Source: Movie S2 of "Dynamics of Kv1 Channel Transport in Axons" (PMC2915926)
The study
The authors use live imaging of cultured rat hippocampal neurons (from E18 embryos) to follow fluorescently tagged Kv1.2 voltage-gated potassium channels in axons, and test what the accessory subunit Kvβ2 and its associated proteins EB1 and KIF3A do in their transport.

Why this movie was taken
It is part of the basic description of channel transport in neurons co-expressing YFP-Kv1.2 and Kvβ2. Only YFP-Kv1.2 is visible; the display appears inverted, so darker means more YFP. Because the channel is spread smoothly along axons, a 50-150 µm segment was first bleached with strong light for 5-10 min, then filmed with weak light to see unbleached channel entering. This is a single widefield view of a proximal axon region; left is towards the soma, right towards the growth cone. 100 frames, 1 s exposure, one frame every 2 s, 198 s in total. The stated total length is 46 µm; no clock or scale bar is visible. The transfection and imaging ages are not given for this movie (the companion movie: transfected at 5 days in vitro, imaged 2 days later).

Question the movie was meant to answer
Does YFP-Kv1.2 move along the axon, and if so in what form, in which direction and how steadily?

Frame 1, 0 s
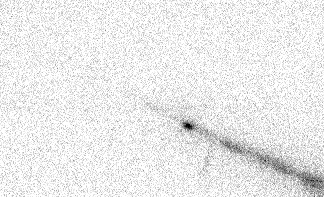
This is a proximal stretch of axon in a young hippocampal neuron that carries Kv1.2, a potassium channel that limits axonal excitability. Four Kv1.2 subunits form the pore, and cytoplasmic Kvβ2 binds beneath it and promotes axonal targeting. As a membrane protein, Kv1.2 should travel long distances in vesicles or tubules. In axons generally, microtubule plus ends point toward the growth cone, so kinesins carry cargo outward and dynein carries it back. Kvβ2 is known to link Kv1 channels to KIF3 (kinesin-2) and the plus-end protein EB1 for outward transport [PMC7824554], but neither partner is visible here. Bleaching removes the smooth channel background so that any carrier still holding fluorescent YFP-Kv1.2 can be followed.

At this moment the soma-side axon is almost emptied of signal, while the growth-cone side keeps a continuous band, probably channel in the plasma membrane and unresolved internal membranes that was bleached less. A faint side process, perhaps a branch, leaves the shaft. Near the transition sits one compact punctum, much stronger than the axon around it, so many channels are concentrated there. It is probably a carrier that arrived from an unbleached region, though a stationary cluster that survived bleaching is possible. One frame cannot show whether it moves, or which way.

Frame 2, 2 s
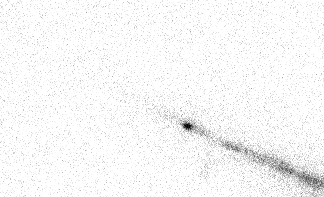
The Kv1.2-rich punctum is holding its place: over these 2 s it stays within about 0.1 µm of where it was, no more than the noise in locating it. In axons generally, a carrier pulled steadily by kinesin or dynein at around 1 µm/s would have covered about 2 µm, an obvious step at this scale, so this one is not on a fast run now. It could be a paused carrier, with its motors detached or pulling against each other, or one tethered to the cytoskeleton. A fixed channel cluster remains equally possible, since one interval cannot separate a pause from permanent anchoring.

The channel in the growth-cone-side shaft also keeps its distribution, and no second carrier enters the emptied soma-side stretch. The paler surroundings do not indicate channel loss, because the cell-free background lightens too.

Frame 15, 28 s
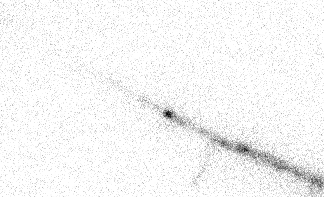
The Kv1.2 punctum is a mobile carrier moving back toward the soma in bouts. It holds still until about 10 s, shifts roughly 1 µm by 16 s, creeps little until 24 s, then advances another 1-1.5 µm by 28 s, about 3 µm in all if 46 µm spans the field. The side process's junction does not travel with it, so this is transport rather than drift, and a fixed cluster can be dropped. Dynein is the probable motor, assuming the usual microtubule polarity. The stop-and-go could reflect competing kinesins, weak motor attachment or temporary tethering.

Two further Kv1.2 carriers cross the brighter growth-cone-side shaft, both toward the soma. A diffuse one probably covers about 8 µm between 6 and 16 s, near 0.8 µm/s, halts close to the side process and is no longer distinct by about 20 s. A more compact one enters at 24 s and covers about 9 µm by 28 s, more than 2 µm/s. The same axon therefore moves Kv1.2 at very different speeds, so the slow carrier is probably held back locally rather than limited by the axon as a whole.

The bleached shaft just ahead of the slow carrier also regains some smooth Kv1.2 signal, by diffusion along the membrane or by carriers too small to resolve.

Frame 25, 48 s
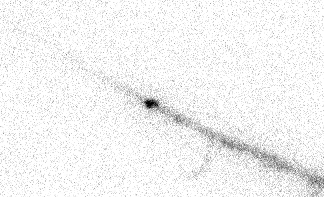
The fast second Kv1.2 carrier catches up with the slow one, and the two stay together. It covers about 11 µm between 28 and 32 s, passing midway at 30 s, so it runs at nearly 3 µm/s. At 32 s it is about 1.5 µm behind on the growth-cone side, and by 34 s the two form one elongated, stronger punctum. That is fast, but retrograde endosomes in axons have been reported from about 0.6 to 5.6 µm/s, with a fast group near 1.9 µm/s in hippocampal neurons [PMC6385319]. The elongated shape lasts, with brief rounding at 42 s, so two carriers are probably docked or held at the same spot. Membrane fusion is possible, but widefield resolution cannot distinguish it from close packing.

The leading carrier creeps somaward at roughly 0.2-0.3 µm/s until about 38 s, then the pair nearly stalls, for a total of about 3 µm. A runner that stops exactly where a slow carrier sits suggests a shared obstacle, such as a crowded or narrow stretch, or direct docking. Differences in motor number, opposing kinesins or tethering could explain why their speeds differed about tenfold before they met.

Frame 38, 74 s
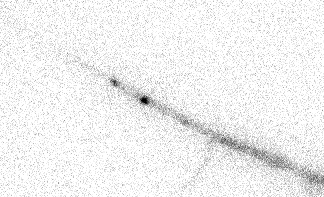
The paired Kv1.2 carriers come apart, and one resumes its trip toward the soma while the other stays almost still. The pair is elongated at 52 s, with its weaker part trailing on the growth-cone side, and rounds up by 56 s. By 60 s a weaker punctum lies about 2 µm ahead of the stronger one. The weaker carrier has probably overtaken the stronger, although a piece splitting off one shared compartment would look similar. Either way, lasting fusion into one vesicle is now less likely.

The weaker carrier covers about 5 µm from 56 to 74 s, averaging 0.3 µm/s, with its pace varying between roughly 0.1 and 0.5 µm/s. The stronger one creeps under 1 µm by 56 s, then barely moves. Because both are in the same stretch of axon, any obstacle can be passed. Each carrier's own motor engagement, tethering or microtubule track probably decides when it runs.

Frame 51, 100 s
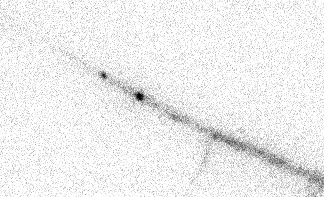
The leading Kv1.2 carrier finishes its active run toward the soma and then slows almost to a stop, so both carriers are now nearly idle. It pauses until 76 s, steps about 1 µm by 78 s, then gains only about 0.8 µm more by 100 s. The stronger carrier stays put until 82 s, then shifts roughly 0.9 µm, mostly by 88 s.

After 78 s the two remain close to 6 µm apart while making similar small shifts. Each could be creeping on weakly engaged dynein. The growth-cone-side shaft does not slide with them: its standing denser zones stay within about 0.3 µm and, if anything, shift slightly the other way, so whole-field drift is excluded. Local stretching of the soma-side axon could still carry both carriers together, so this creep is weaker evidence of motor transport than their earlier separation. The side process sways, so only its base is a useful landmark.

A diffuse Kv1.2 patch behind them shifts about 1.5 µm somaward, mainly after 88 s. It may be a third, dimmer carrier or a loose group.

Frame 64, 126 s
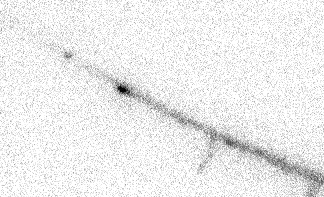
Both Kv1.2 carriers resume travel toward the soma, in separate bouts. The leading carrier covers about 5.7 µm, running near 0.3 µm/s from 104 to 112 s, almost stopping until 118 s, then running again. The stronger one gains about 2.7 µm, mainly between 104 and 118 s. Their gap widens from 6 to 9 µm while the side process's base stays roughly in place, so axon sliding cannot explain this travel. Dynein, repeatedly engaging and being held back, is the probable cause.

The dim patch behind them now behaves like a third carrier: after creeping somaward, it advances about 3 µm between 118 and 122 s, around 0.7 µm/s. By 126 s it is no longer separate and the stronger punctum has a trailing extension, so it has probably caught up, as the second carrier did near 34 s. Docking and fusion cannot be distinguished.

The leading punctum weakens while the stronger one does not, so uniform bleaching is not enough; it may be leaving focus or losing channel.

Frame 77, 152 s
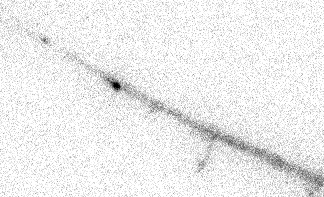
The two Kv1.2 carriers keep moving independently, and only the leading one makes a clear run toward the soma. It covers about 3.3 µm by 140 s at a fairly steady 0.25 µm/s, probably driven by dynein, then pauses until 148 s and gains roughly 0.5 µm by 152 s. It remains dim but compact, so it still holds channel.

The stronger carrier advances about 1.2 µm by 140 s, slips back about 0.8 µm toward the growth cone by 146-148 s, then recovers. The leader and the standing zones of the distal shaft hold still during the slip, so field drift cannot explain it. A kinesin briefly winning against dynein, recoil on a tether or local axon flexing could.

The stronger punctum's extension trails on the growth-cone side until about 138-140 s, and by 148-152 s an extension lies on its soma side instead. The third carrier may have passed alongside it, but no separate punctum is resolved, so a reshaped membrane is also possible. The smooth Kv1.2 signal is about twice as high behind the stronger carrier as ahead of it, so refilling of the bleached axon reaches only about this point; a narrowing that also slows carriers is one possible reason. At 152 s a diffuse Kv1.2 patch lies 6 µm behind, possibly another carrier; its direction is unknown.

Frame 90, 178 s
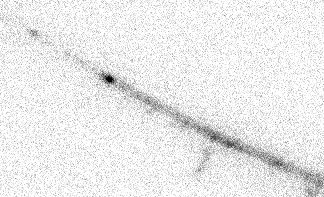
Both Kv1.2 carriers are now mostly held in place and only edge toward the soma, so this is a low-motility phase. The stronger one moves about 1 µm by 156 s, then gains only about 0.5 µm more by 178 s, with a backward slip of about 0.6 µm at 160-162 s and a smaller one by 170 s. The leading one creeps about 1.9 µm at 0.07 µm/s on average, far below its earlier 0.25-0.3 µm/s runs. Their gap first narrows to about 11.5 µm, then reopens to 12.6 µm, so at least part of the movement belongs to each carrier. Dynein that rarely stays engaged, or a tether that holds against it, would both fit.

The stronger carrier's soma-side extension stretches to almost 2 µm ahead by 158 s, then is drawn back by about 162-164 s as the carrier slips backward. A small carrier trying to leave but held, or a membrane tubule pulled out by motors and recoiling, would both look like this.

The diffuse patch noted at 152 s fades and faintly reappears at nearly the same spot, so it is more likely a fixed site or small protrusion than a carrier. Denser zones in the growth-cone-side shaft also hold position, probably standing pools of channel, unlike the patches that ran through this shaft in the first half minute.

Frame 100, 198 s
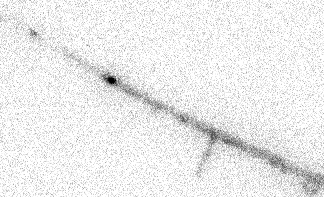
Both Kv1.2 carriers end the movie nearly parked. The leading one stays within about 0.1 µm for the full 20 s. The stronger one slips about 0.4-0.5 µm toward the growth cone by 188 s, then recovers only slightly. Because the leader does not shift, whole-field drift cannot explain the slip; tether recoil, a brief kinesin pull or local axon flexing could.

In the growth-cone-side shaft, denser Kv1.2 zones, including one at the side process's junction, vary in strength but keep their places, so they are probably standing pools rather than carriers. The process still contains channel and joins the shaft there, consistent with a branch or filopodium. The smooth signal is still about twice as high behind the stronger carrier as ahead of it.

Over the movie, compact carriers move Kv1.2 toward the soma: slowly and in bouts for the two tracked throughout, and at more than 2 µm/s for the one that ran in near 24-32 s. The leader gains about 18 µm after leaving the pair, against 5-6 µm for the stronger one. Dynein probably drives this, perhaps for recycling or degradation. No clear outward run appears here, but one axon cannot rule out delivery, and the roles of Kvβ2, EB1 and KIF3A remain untested.

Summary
In this hippocampal axon, Kv1.2 travels in compact carriers, seen because bleaching had nearly emptied the soma-side shaft. The first carrier stayed put until about 10 s, then moved roughly 3 µm toward the soma by 28 s. Meanwhile a diffuse carrier probably crossed the distal shaft at about 0.8 µm/s (6-16 s), and a compact one ran in at 2-3 µm/s from 24 s, joined the first at 32-34 s, and the pair nearly stalled. From about 56-60 s they separated: a weaker carrier led and the stronger lagged. Their gap grew from 6 µm at 100 s to 12 µm at 152 s and almost 13 µm at 198 s, so each was controlled separately. The leader ran at about 0.25-0.5 µm/s between pauses, gaining about 18 µm after separation; the stronger one gained 5-6 µm. A probable third carrier reached the stronger one near 124-126 s. After 152 s both mostly crept or parked. Smooth Kv1.2 signal also refilled much of the bleached shaft. Dynein is the likely motor, assuming the usual plus-end-out axonal microtubules. Cargo identity and purpose are unknown; recycling or degradation is a guess.

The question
Partly answered. YFP-Kv1.2 clearly moves along this axon, in small puncta that are probably vesicles or short tubules. Every carrier that could be followed travels net toward the soma, while the side process's base and the standing zones of the distal shaft stay nearly in place, so this is not drift. Speeds differ about tenfold within one axon. Movement of the two long-tracked carriers is unsteady: runs alternate with pauses lasting seconds to tens of seconds, and late motion almost stops (152-198 s). Small backward slips of the stronger carrier could be tether recoil, kinesin pulling or local axon flexing, but not whole-field drift. No outward run stands out from noise, but the brighter growth-cone-side shaft could hide dim ones. One axon cannot establish the usual direction, or what Kvβ2, EB1 or KIF3A contribute.

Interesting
1. The stronger carrier may be a meeting site. Carriers joined it near 34 and 126 s and one left after 56 s. Its extension trailed until about 138-140 s, lay on the soma side by 148-152 s, stretched almost 2 µm ahead at 158 s and was drawn back by about 164 s. It could be an endosome exchanging Kv1.2, a carrier with a pulled tubule, or just a crowded stopping place. Confidence in the meetings is moderate, in fusion low. Test with super-resolution imaging and Rab5, Rab7 or LAMP1 markers.

2. The emptied shaft regains smooth signal, most strongly next to the unbleached side, while the more distal shaft does not brighten, so display scaling alone cannot explain it. From about 108 s the level is roughly twice as high behind the stronger carrier as ahead of it. Unresolved small carriers or membrane diffusion could refill it, perhaps slowed by a narrowing or barrier near that carrier; YFP recovering from a dark state or a focus change could contribute. Confidence in the refilling is moderate to high, in its cause low. Repeat with fixed axons, a photoconvertible tag and microtubule disruption.

3. The leader fades, mainly between 100 and 126 s, while the stronger carrier does not visibly do so; the stronger one's centre is near the display ceiling, so modest fading there could be hidden. The leader may lose channel or leave focus; confidence in loss is low. Test with z-stacks and an extracellular pH-sensitive tag on Kv1.2 to detect surface delivery.

